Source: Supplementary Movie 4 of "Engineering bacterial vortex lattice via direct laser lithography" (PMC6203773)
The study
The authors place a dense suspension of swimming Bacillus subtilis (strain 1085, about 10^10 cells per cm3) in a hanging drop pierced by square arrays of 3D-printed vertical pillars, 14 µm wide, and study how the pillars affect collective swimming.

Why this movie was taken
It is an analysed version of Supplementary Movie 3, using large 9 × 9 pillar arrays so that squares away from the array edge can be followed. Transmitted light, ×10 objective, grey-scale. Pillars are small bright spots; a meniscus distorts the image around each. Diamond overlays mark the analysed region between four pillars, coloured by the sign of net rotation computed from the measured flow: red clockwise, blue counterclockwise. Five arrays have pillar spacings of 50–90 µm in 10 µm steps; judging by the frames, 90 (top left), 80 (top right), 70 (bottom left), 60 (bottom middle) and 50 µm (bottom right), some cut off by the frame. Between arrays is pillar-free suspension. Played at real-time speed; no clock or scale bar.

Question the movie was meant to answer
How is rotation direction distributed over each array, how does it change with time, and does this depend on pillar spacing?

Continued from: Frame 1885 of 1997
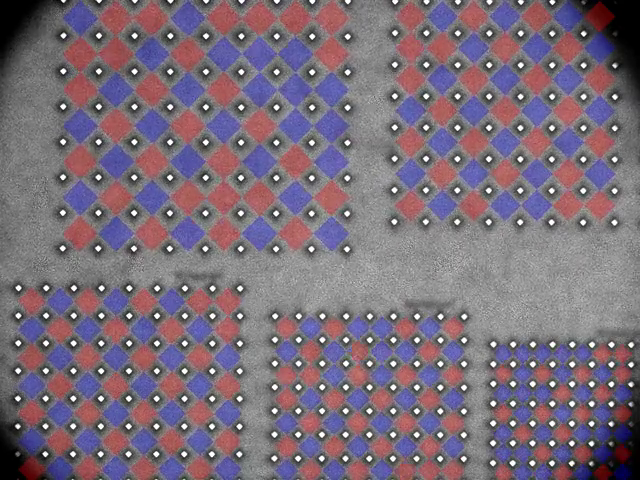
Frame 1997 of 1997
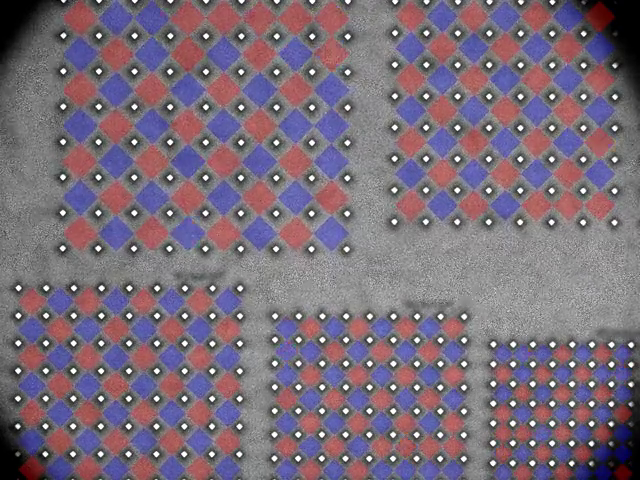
The 90 µm array returns to near-complete alternation, so its breakdown at frame 1877 was temporary. Same-sense runs pass through rows four to seven and dissolve. By the end, rows two to seven alternate in one phase except for a vortex in row four, facing the 80 µm array. The ordered core, in phase throughout, probably re-entrains its surroundings, but the top visible row swings from a counterclockwise run to a clockwise one, so nothing suggests the array is now locked.

The 70 µm lattice heals its top corner and alternates in every visible square. At 80 µm only the bottom row errs, ending with three clockwise neighbours at one corner. The 60 µm top row passes through same-sense runs before alternating, while runs remain lower down; 50 µm keeps its centre in phase with faults at its sides.

Over the movie, each array favours one alternating phase throughout. Visible squares are in it 97% of the time at 70 µm, 93% at 60, 89% at 80, 83% at 50 and 75% at 90. The 70 µm squares, with gaps of about 56 µm between pillars, probably best match the natural swirl, typically 40–50 µm across [PMC11929451]. Larger vortices wander and lose phase for longer; the smallest rotate weakly, so their sign flickers but soon returns.

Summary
Swimming *B. subtilis* push fluid and align with neighbours, so dense suspensions form swirls, typically 40–50 µm across [PMC11929451]. Here pillars probably pin swirls between them, and adjoining swirls tend to counter-rotate because their shared streams then run the same way. All arrays held both senses at frame 1, and each already leaned toward the checkerboard phase it favoured to the end. The 70 µm lattice alternated almost throughout from frame 257, with faults at the margins. The 60 µm interior was nearly as steady. The 80 µm array ordered over the first third of the movie; later faults healed. The 90 µm array repeatedly lost and regained order around a persistent core, nearly alternating at 1733 and 1997. The 50 µm squares changed sign most often but usually flipped straight back. Readout gaps at 1309, 1501 and 1881 were display events: changes across them match any ordinary eight frames, so no time appears to be missing.

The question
Neighbouring vortices alternate at every spacing, but the steadiness depends on it. Visible squares were in their array's favoured phase 97% of the time at 70 µm, 93% at 60, 89% at 80, 83% at 50 and 75% at 90. The share of squares changing sense per four frames ranks differently: 2, 3, 5, 13 and 8%. So 90 µm loses phase for longest, while 50 µm flickers. In the unmarked version of this recording, early flow around 50 µm squares is only about a quarter as fast as at 70 µm, and squares about to flip rotate slowly. The answer is clear for distribution and this ranking, but partial for mechanism. There is one array per spacing, each is partly cut off by the frame, and the dim corners are unreliable. The open suspension is not mapped for comparison.

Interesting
The central 90 µm core kept its frame 1 phase through most of the movie. It lapsed between frames 509 and 689, then returned to the same phase. Its vortices may be reset by surviving neighbours, since a lower corner stayed in phase during that lapse, or the local geometry may bias them. I am sure of the recurrence, unsure of its cause. Reversibly stopping motility and restarting it would show whether the same phase returns.

Faults heal faster when their neighbours are in step. At 80 µm, 38% of isolated interior faults heal within four frames, against 10% of those with three faulty neighbours; at 90 µm the figures are 28% and 12%. In-step squares likewise flip more often beside faults. This supports repair by neighbour coupling, with fair confidence, although a passing jet that disturbs several squares together would give a similar trend. Reversing one vortex with a local flow and measuring its recovery would separate these.

The 50 µm array looks disordered in single frames, yet its centre stays in one phase about 90% of the time. Weak swirls may be masked by noise in the flow measurement, or may truly reverse and be pulled back by neighbours. I cannot tell which. Imaging this array at higher magnification and measuring vortex strength as well as sign would decide.

